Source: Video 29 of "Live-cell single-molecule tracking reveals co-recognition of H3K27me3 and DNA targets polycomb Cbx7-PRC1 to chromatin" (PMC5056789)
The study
The authors label individual Cbx proteins, subunits of the Polycomb complex PRC1, in living mouse embryonic stem cells, track them, and use mutant proteins and mutant cell lines to ask how these proteins are brought to chromatin.

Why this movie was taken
It belongs to a set of time-lapse recordings made to measure how long Cbx7 and altered versions of it stay on chromatin. Wild-type (PGK12.1) cells stably express HaloTag fused to Cbx7 lacking amino acids 1–62, which removes the chromodomain, the part known to bind histone H3 carrying K27me3. The HaloTag is labelled sparsely with the dye JF549, so that single molecules can be seen as spots (displayed in green). No other marker is described. Imaging uses inclined (HILO) illumination; each exposure is 30 ms followed by 170 ms dark, so one frame every 0.2 s. Single panel, 250 frames, printed clock 0.0 to 49.8 s. Scale bar 2 µm. The nuclear outline is not marked.

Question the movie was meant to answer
How long do individual molecules of Cbx7 without its chromodomain stay in one place?

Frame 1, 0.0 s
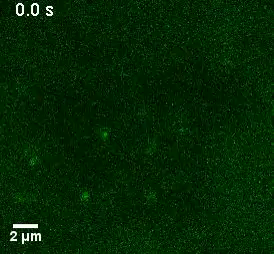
Cbx7 is a subunit of canonical PRC1, the Polycomb complex that helps keep developmental genes silent in embryonic stem cells. PRC2 places the H3K27me3 mark, and Cbx7's chromodomain can bind it. Other work gives Cbx7 further contacts: an AT-hook-like motif, which together with the chromodomain forms a DNA-binding unit (PMC5621756), and a C-terminal box that binds Ring1b and so joins it to the rest of PRC1. The truncated protein here keeps the motif and the box but lacks the chromodomain, so its DNA contact may be weakened too. The cells are wild type, so the mark and endogenous Cbx7 should still be present. The experiment therefore asks how long the remaining contacts can hold a molecule on chromatin.

In this first exposure, two Cbx7 molecules stand out as compact spots several micrometres apart, with a few fainter, more diffuse signals nearby. A freely diffusing nuclear protein would probably spread its light over much of a micrometre in 30 ms, so the compact spots are probably molecules held nearly still, most likely on chromatin. The fainter ones may be moving or out of focus. Some immobilisation without the chromodomain thus seems possible, but one frame gives no dwell time. When a spot later vanishes, release, dye bleaching or movement out of focus could each explain it.

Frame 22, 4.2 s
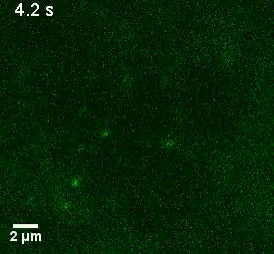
The truncated Cbx7 can be held for seconds without its chromodomain, but different molecules stay for very different times. One of the two molecules picked out at the start is still in essentially the same place at 4.2 s. A freely diffusing protein would probably have wandered a micrometre or more within one 0.2 s interval, so this one is most likely tethered to chromatin.

Its partner, about 5 µm away, stays put until 3.8 s, then is missing from 4.0 s, when an equally bright compact spot lies about 1.6 µm off. At 4.2 s two spots lie 1.3–1.7 µm from the empty site; either could be the released molecule or a different one. A third molecule settles by 0.4 s and holds within about 0.2 µm to 2.4 s, then is gone by 2.8 s. Others appear only briefly or change position, as expected of mobile or weakly held protein.

Remaining contacts, perhaps with DNA or through Ring1b to neighbouring PRC1, probably provide the hold; the movie cannot say which. Bleaching could also have ended either stay.

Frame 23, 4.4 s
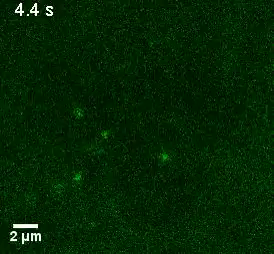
Chromatin still holds the longest-staying Cbx7 molecule, while its neighbours show no such hold. That molecule lies within about 0.1 µm of its earlier position, no more than localisation error and chromatin jiggle would give, so its stay now reaches at least 4.4 s without a chromodomain.

The two spots near the departed partner's site both fail to stay put: the brighter one is replaced by a spot about 0.5 µm off, and the dimmer one's place is empty, with a faint spot roughly 1.5 µm away. The spot furthest from this pair is also gone, and a compact one sits about 1 µm from its place. Each could be one molecule moving or two different molecules. Another molecule appears where none was visible, perhaps entering the focal plane.

Compactness in 30 ms therefore shows only brief slowing; persistence across frames is the stronger evidence of binding. Free, briefly trapped and stably held molecules probably coexist.

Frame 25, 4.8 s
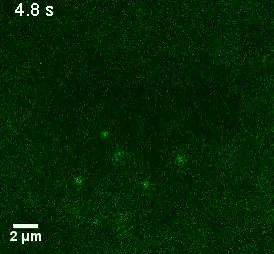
The same Cbx7 molecule is still held, within about 0.1 µm of its place at 4.4, 4.6 and 4.8 s, so its stay without a chromodomain now reaches at least 4.8 s. Around it, the other labelled molecules turn over within one or two 0.2 s intervals, probably because most are diffusing or only briefly caught.

The compact molecule about 5 µm away becomes a broad, faint blur near the same spot at 4.6 s. At 4.8 s a compact spot lies about 1.3 µm off. One molecule may have come loose, moved and slowed again, but drift out of focus or a second molecule fits too.

Another site, about 4 µm from the held molecule, is occupied at 4.4 s, empty at 4.6 s and occupied about 0.3 µm away at 4.8 s. Rebinding nearby, dye blinking or a newcomer could explain this, so it should not be counted as one continuous stay.

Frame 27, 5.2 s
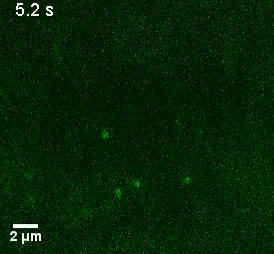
Chromatin keeps its hold on the same Cbx7 molecule, which stays within about 0.1 µm of its site at 4.8, 5.0 and 5.2 s. It was already there in the first frame, so 5.2 s is only a minimum for this stay without a chromodomain.

The other molecules show much weaker capture. One about 5 µm from the held molecule shifts only about 0.2 µm by 5.0 s, but at 5.2 s its place is empty and a compact spot lies about 0.9 µm away. If this is one molecule, it was probably caught briefly and then released; a jump that size in 0.2 s suits a nuclear protein diffusing at roughly 1 µm²/s. The compact molecule about 4 µm away at 4.8 s is gone by 5.0 s, and another, visible at 5.0 s, is absent at 5.2 s. Such abrupt losses probably reflect mostly diffusion, though bleaching or leaving focus remains possible.

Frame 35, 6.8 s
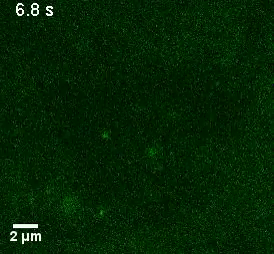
Chromatin still holds the first Cbx7 molecule, whose stay without a chromodomain now reaches at least 6.8 s. It remains within about 0.1 µm of its site while every other compact molecule seen at 5.2 s is lost. With labelling this sparse, one molecule held throughout is more likely than a succession of newcomers. Its dye has also survived, weakly favouring motion over bleaching for the quicker losses.

About 5 µm away, one molecule shifts only about 0.2 µm by 5.4 s, with another roughly 0.7 µm beside it; neither remains compact there at 5.8 s. Further out, a molecule at 5.8 s is displaced about 0.5 µm at 6.0 s and absent at 6.2 s, suggesting slowed motion rather than firm binding.

By 6.8 s two different compact molecules are visible. One sharpens where faint signal was already present from about 6.0 s, so it may have been held slightly out of focus or newly captured.

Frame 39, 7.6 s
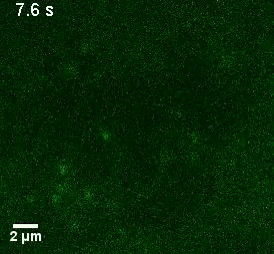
Chromatin keeps its hold on the long-staying Cbx7 molecule, which remains within about 0.1 µm of its site in every frame to 7.6 s. A lone tether would have to survive unbroken this long; brief unbinding with immediate recapture, shorter than 0.2 s, would look the same.

Neither of the other compact molecules from 6.8 s becomes stably held, which weakens the idea of firm capture. The one about 4 µm away appears to step roughly 0.7 µm by 7.0 s and again by 7.2 s, shifts only about 0.2 µm by 7.4 s, then loses its compact spot by 7.6 s. If it is one molecule, it was probably slowed by repeated weak contacts, then left. Another, compact at 7.0 s, is gone by 7.2 s.

About 6 µm from the held molecule, several truncated Cbx7 molecules change position. One stays within about 0.1 µm from 7.4 to 7.6 s, too briefly to establish binding.

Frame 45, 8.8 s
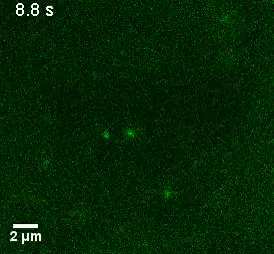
Chromatin still holds the first Cbx7 molecule, within about 0.1 µm of its site in every frame to 8.8 s, while the other molecules mostly remain mobile. Dye survival and focus also limit how long such a stay can be followed, so 8.8 s remains a minimum.

None of the molecules about 6 µm away keeps its place at 7.8 s, so the one that had paused was probably only briefly slowed. Elsewhere, a diffuse molecule about 5 µm from the held one barely shifts from 7.8 to 8.0 s. A compact spot then lies about 0.7 µm off at 8.2 s, and nothing is left nearby by 8.6 s.

A bright molecule at 8.2 s is followed by dimmer spots about 1.1 µm and then 0.7 µm further on, and is lost by 8.8 s. If it is one molecule, it was probably diffusing with brief slowdowns.

Two newcomers at 8.8 s, one about 2 µm from the held molecule, have no measurable dwell yet. Each may have been captured, or may simply have entered focus.

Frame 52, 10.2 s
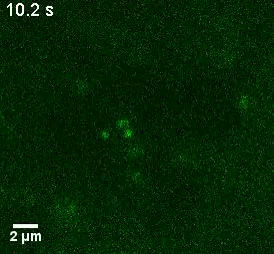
Chromatin now appears to hold two truncated Cbx7 molecules at once. The long-staying one keeps its place to 10.2 s, and the neighbour about 2 µm away, which I could not time at 8.8 s, has stayed at least 1.4 s. Neither shifts more than about 0.2 µm, so this neighbour was probably captured rather than just passing through focus. The dimmer of the two fades at 9.2 s and is brighter again at 9.6 s in the same place, which suggests slight defocus or dye flicker, not release.

The third molecule from 8.8 s, about 6 µm away, is gone by 9.0 s. From 9.8 s another truncated Cbx7 appears within about 2 µm of both held molecules and, if single, moves by about 1 µm in each of the next two intervals without settling. A second mobile molecule approaches from 9.6 s in steps of roughly 0.7–1.6 µm and is a blur by 10.2 s. Passing this close to occupied sites did not hold either, so capture probably needs a specific contact, or is simply infrequent.

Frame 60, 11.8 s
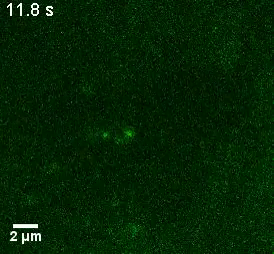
Chromatin still holds both truncated Cbx7 molecules, while the space around one of them keeps being visited by mobile protein. Each held molecule stays within about 0.1–0.2 µm of its site, so the longer stay is now at least 11.8 s and its neighbour's at least 3.0 s. The dimmer one weakens at 11.6 s and recovers in place at 11.8 s, again more like flicker or slight defocus than release.

Beside the brighter one, a blur closes in at 10.4 s. A compact molecule lies about 1.1 µm off at 10.8 s, overlaps it at 11.0 s, and gives way to broad signal at 11.2 s and a faint patch about 1 µm away at 11.8 s. If this is one molecule, local weak contacts probably slow its escape, which qualifies my earlier view that nearby passers simply move on; successive visitors fit too.

About 5 µm away, another molecule apparently jumps 1.4 µm by 11.0 s, pauses to 11.2 s and is gone by 11.6 s, consistent with brief capture.

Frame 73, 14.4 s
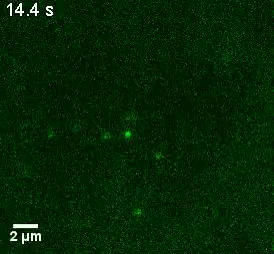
Chromatin still holds both truncated Cbx7 molecules: each remains within about 0.15 µm of its site, so the minimum stays reach 14.4 s and 5.6 s. The dimmer one is broad and faint at 14.4 s, as it was in earlier fades, so slight defocus is likelier than release.

Mobile Cbx7 keeps sampling the space around the brighter one without being captured: a molecule lies about 1.7 µm away at 12.6 s, another about 1.1 µm away at 13.6 s, broadens nearly in place by 14.0 s and is gone from there at 14.4 s. A single visitor would suggest locally slowed diffusion, but positions on different sides fit successive visitors just as well.

About 6 µm off, a bright molecule at 13.2 s has no lasting hold; at 14.0 s one compact spot lies about 2.4 µm away, while a fainter one nearby shifts only about 0.3 µm by 14.4 s. More molecules are now visible at once, yet none is a confirmed new stable capture, so long holds remain the minority.

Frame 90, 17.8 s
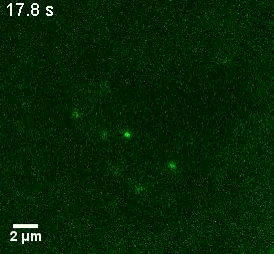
Chromatin still holds both truncated Cbx7 molecules, bringing their minimum stays to 17.8 s and 9.0 s without a chromodomain. The brighter one remains within about 0.1 µm of its site. The dimmer one, which is the longer-held, shifts only about 0.2 µm, within what chromatin jiggle and the poor localisation of a weak spot allow. It is now faint and broad at every time sampled since 14.4 s, which favours a tether slightly out of focus over the dye flicker I suggested earlier.

Other Cbx7 molecules keep exploring without lasting capture. Elongated, diffuse signal beside the brighter molecule at 15.0 s probably reports protein moving during the exposure; it is broader and further off at 15.6 s and gone by 16.0 s. About 4 µm from the brighter molecule, another apparently moves 0.9 µm, then 0.6 µm by 16.6 s, and is lost by 17.2 s.

A bright, compact molecule about 4.5 µm from the brighter held one, and 6 µm from the longest-held, has no dwell yet at 17.8 s.

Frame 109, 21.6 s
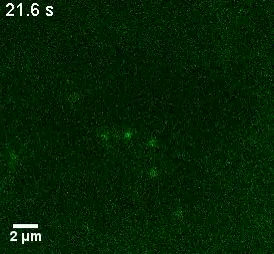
Two truncated Cbx7 molecules remain on chromatin, so their minimum stays without a chromodomain reach 21.6 s and 12.8 s. The brighter one, held since 8.8 s, keeps within about 0.1 µm of its site, and the longer-held, dimmer one within about 0.2 µm. The dimmer one becomes compact again by 19.0 s in the same place, as a tethered molecule moving back toward focus would. The brighter one dims after 20 s; because a single dye bleaches in one step, gradual dimming suggests a small axial shift rather than bleaching.

The bright molecule from 17.8 s is missing from its site by 18.4 s, so its compactness did not mean lasting capture. About 1.7 µm from the longest-held molecule, another lingers from 19.0 to 20.4 s within roughly 1 µm, probably slowed by weak contacts. A visitor 1.2 µm from the brighter one at 19.6 s does not stay.

About 3 µm from the brighter one, a compact molecule at 20.4 s is followed by spots about 0.45 µm further on at 21.0 and 21.6 s. If single, it moves too slowly for free diffusion and too far for a fixed tether, perhaps through repeated weak contacts.

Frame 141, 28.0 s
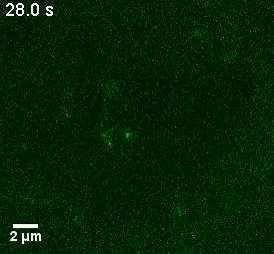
Chromatin still holds both truncated Cbx7 molecules, extending their minimum stays without a chromodomain to 28.0 s and 19.2 s. Each remains within about 0.2 µm of its site, while visitors less than 1 µm from one or the other at 22.6, 23.8 and 28.0 s are clearly separate molecules. The 23.8 s visitor is gone from its place by 24.0 s, so proximity again did not secure it.

A third site is probably binding Cbx7. About 7 µm from the brighter held molecule, weak, broad signal stays within about 0.3 µm in nearly every frame from 21.6 to 28.0 s, even when a clearer spot lies about 1 µm away at 27.0 s. A defocused tether fits better than repeated visits.

Two others were probably held loosely. The slow molecule from 20.4 s lingers within about 1 µm to 23.6 s, then blurs and is lost. Another appears at 25.0 s about 4 µm from the brighter one and wanders over roughly 0.5 µm to 27.8 s, far more than the held pair, then broadens at 28.0 s, suggesting loosening or defocus.

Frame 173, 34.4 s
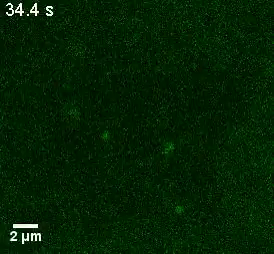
Chromatin appears to have lost one of its two long-held Cbx7 molecules. The brighter one, there since 8.8 s, stays within about 0.1 µm to 31.6 s and is gone at 31.8 s, a stay of 22.8 s. Its abrupt loss fits release or bleaching. A compact spot about 1 µm away at 32.2 s is clearly brighter and comes two frames later, so it may be a newcomer rather than the released molecule. The dimmer one holds to 34.4 s, although extra, elongated signal at 33.4 s may include a visitor.

Visitors can be held too: the one beside the dimmer molecule at 28.0 s keeps its place within about 0.1 µm to 31.0 s, then leaves, an intermediate hold of 3 s.

The third site remains occupied within about 0.3 µm and sharpens by 34.4 s, favouring a tether. The loosely held molecule that broadened at 28.0 s re-sharpens by 29.2 s, making defocus likelier than loosening then. It moves nearly 1 µm by 32.2 s in small steps and fades to a weak signal. That is too slow for free diffusion, so it may ride mobile chromatin or hop between weak contacts.

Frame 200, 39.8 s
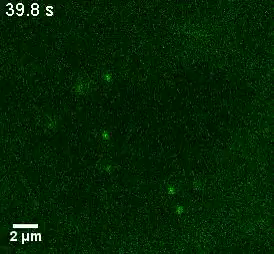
Chromatin still holds both remaining tethered Cbx7 molecules, about 8 µm apart, each within about 0.15 µm of its site. The longest stay now reaches at least 39.8 s without a chromodomain, and the third site has been occupied for more than 18 s. Both brighten in place after 35.2 s, as tethered molecules returning to focus would.

The slowly moving molecule first seen at 25.0 s, about 5 µm from the longest-held one, is probably still attached to something. Its signal is barely visible near 35 s, then strengthens, shifts about 0.5 µm by 38.0 s and keeps within about 0.3 µm to 39.8 s. Continuous faint signal favours one molecule over a new capture, though a replacement during the faint stretch is possible.

About 2.5 µm from the longest-held molecule, spots from 37.2 s step by 0.4–1 µm and then stay within about 0.4 µm from 38.6 to 39.8 s. If single, this molecule slowed before being briefly caught. Another, about 1.6 µm from the third site, creeps roughly 0.6 µm between 38.8 and 39.8 s. The bright molecule about 5 µm away at 34.4 s is gone by 35.2 s, so mobile and tethered Cbx7 still coexist.

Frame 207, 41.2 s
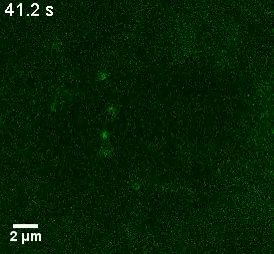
Chromatin appears to have lost the truncated Cbx7 molecule at the third site, while the longest-held one stays within about 0.1 µm to at least 41.2 s. The third-site molecule is compact and in place at 40.6 s but missing by 40.8 s. Weak signal had marked this place since about 21 s, so the stay was probably more than 19 s. With no compact successor nearby, release, bleaching and loss of focus remain open.

The slowly moving molecule about 5 µm from the longest-held one broadens and wanders over roughly 0.5 µm, far more than the longest-held site, so loose confinement, repeated weak contacts or mobile chromatin are likelier than a firm, fixed tether.

About 2.5 µm from the longest-held molecule, the slow neighbour stays within about 0.3 µm to 40.4 s and then leaves. Diffuse signal about 1.5 µm from the longest-held molecule at 40.8 and 41.2 s could be this molecule, released, or another passing through. A bright molecule near the third site, slowed since 38.8 s, is lost by 40.2 s, so short stays still outnumber long ones.

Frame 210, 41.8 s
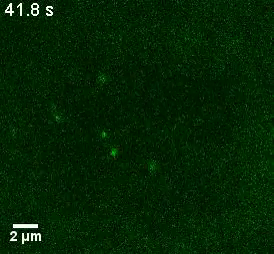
Chromatin still holds the longest-staying truncated Cbx7, within about 0.1 µm to at least 41.8 s, and may be capturing a second molecule beside it. The diffuse neighbour from 41.2 s is followed at 41.4 s by a spot about 0.7 µm off. Signal then stays within about 0.3 µm, about 1.6 µm from the held molecule, and becomes bright and compact by 41.8 s. If single, this molecule slowed before settling. Movement into focus would also sharpen it, and 0.4 s is too short to establish binding.

Other molecules stay mobile. One compact about 2 µm away at 41.2 s is replaced by a blur about 1.7 µm off, and nothing remains there by 41.6 s. Another apparently jumps about 1.3 µm, blurs, then reappears about 1.5 µm away, consistent with free diffusion.

The slowly moving molecule about 5 µm away, broad but within about 0.2 µm throughout this short stretch, may be slightly out of focus rather than moving quickly.

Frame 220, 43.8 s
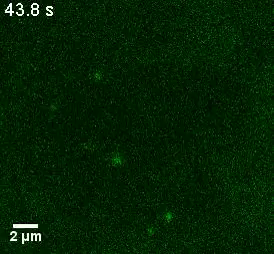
Chromatin appears to have lost its longest-held truncated Cbx7 between 42.0 and 42.2 s, after a stay of at least 42.0 s without a chromodomain. Its site stays empty, so release and bleaching are both possible. The newcomer that sharpened 1.6 µm away also loses its compact spot at 42.2 s, making firm capture there unlikely. Signal elsewhere persists, arguing against a field-wide focus shift.

Cbx7 is soon slowed again close to where the newcomer was: signal wanders by up to about 1 µm, then stays within about 0.1 µm from 43.2 to 43.8 s, roughly 0.7 µm from the newcomer's last place and about 2 µm from the long-held site. It may be the newcomer itself. Its broad outline from 43.4 s suggests a slightly defocused or loosely held molecule.

Two other molecules remain confined. One, faint, stays within about 0.2 µm throughout, like a weakly seen tether; the slowly moving one drifts about 0.5 µm from 41.8 s, suggesting looser holding or mobile chromatin. Others still come and go, although one arriving by 43.4 s is in place at 43.8 s.

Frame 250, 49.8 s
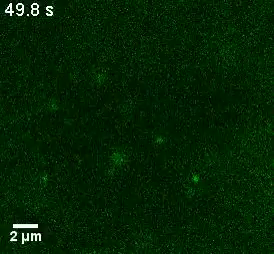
Chromatin probably holds the truncated Cbx7 that slowed about 2 µm from the vacated long-held site: it stays within about 0.2 µm to the end, at least 6.6 s. Its image is nearly twice as wide as that of in-focus held molecules but its centre hardly moves, so slight defocus now seems likelier than loose holding. Visitors at 46.8 and 47.8 s, 1.2–1.3 µm away on different sides, do not remain.

Two others, each 6–7 µm from it, also look tethered. One, the molecule that drifted earlier, now keeps within about 0.3 µm; the fainter is unclear at 44.8 s but returns in place.

Elsewhere, one molecule holds within about 0.1 µm from 45.4 to about 47.0 s. Another, compact from 48.0 s, creeps about 1.5 µm in small steps by 49.8 s, too slowly for free diffusion, perhaps through repeated weak contacts.

Without its chromodomain, then, Cbx7 can still be held for tens of seconds, but most visible stays are far shorter. Judging the chromodomain's contribution needs intact Cbx7 imaged alike and correction for bleaching; the last stays are cut off by the movie's end.

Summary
Cbx7 joins PRC1 through Ring1b and also contacts DNA, although in other work the DNA-binding unit includes the chromodomain (PMC5621756). The truncated protein should therefore still be able to search the nucleus and be held without binding H3K27me3. Most visible molecules are mobile or linger for less than a few seconds. A few probably attach to chromatin for much longer.

The first held molecule is present at 0.0 s, stays at one site to 42.0 s and is gone by 42.2 s. A second is held nearly 2 µm away from 8.8 to 31.6 s. A third site, 8 µm from the first, is occupied from about 21 to 40.6 s, weakly at first.

A fourth molecule can probably be followed from 25.0 s to the end. It moves more than 1 µm in slow steps, then settles within about 0.3 µm. After the longest hold ends, another signal persists from 43.2 s about 2 µm from that site. Its broad outline fits a defocused tether.

Some molecules pause and move on, so free, slowed and tethered states probably coexist.

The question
The movie answers partly. Single molecules of Cbx7 without its chromodomain apparently stay from under a second to tens of seconds. Observed stays include 3.8 s for the first molecule's early partner, 2–3 s for two others, 22.8 s for the brighter neighbour and at least 42.0 s for the longest. Of 56 stays of 0.4 s or more, 21 reach 1 s and 7 reach 4 s.

These are not a residence-time distribution. The longest stay began before the movie, and bleaching, focus and rebinding can change apparent durations. Attachment to chromatin is inferred, since no chromatin marker is present. In one companion movie of intact Cbx7, 22 of 138 such stays reach 4 s, a similar share, but single cells cannot show whether the chromodomain lengthens stays. In other work, stable binding of intact CBX7 also ran into the bleaching limit (PMC7873255).

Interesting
First, held truncated Cbx7 seems to show several lifetimes, possibly reflecting DNA contact, Ring1b-dependent PRC1 assembly or rebinding. I am fairly confident that stays vary widely, but not that distinct classes exist. Bleach-corrected survival curves, at several dark intervals, from mutants of the AT-hook-like motif and Ring1b-binding box would test this.

Second, some molecules move too slowly for free diffusion, as from 20.4 to 23.6 s, from 25.0 s onward and from 48.0 to 49.8 s. They may make repeated weak contacts or ride mobile chromatin. Confidence is moderate, since signal is nearly continuous between frames, but a faint stretch could hide a swap. Faster tracking with sparser labelling and a chromatin marker could separate these.

Third, two long holds and several lingering visitors lie within about 2 µm of one another, perhaps in a Polycomb-rich region. Confidence is low: the numbers are tiny and chance proximity is plausible. Two-colour imaging with labelled endogenous Ring1b, compared with randomised positions within the nucleus, would test for real clustering.

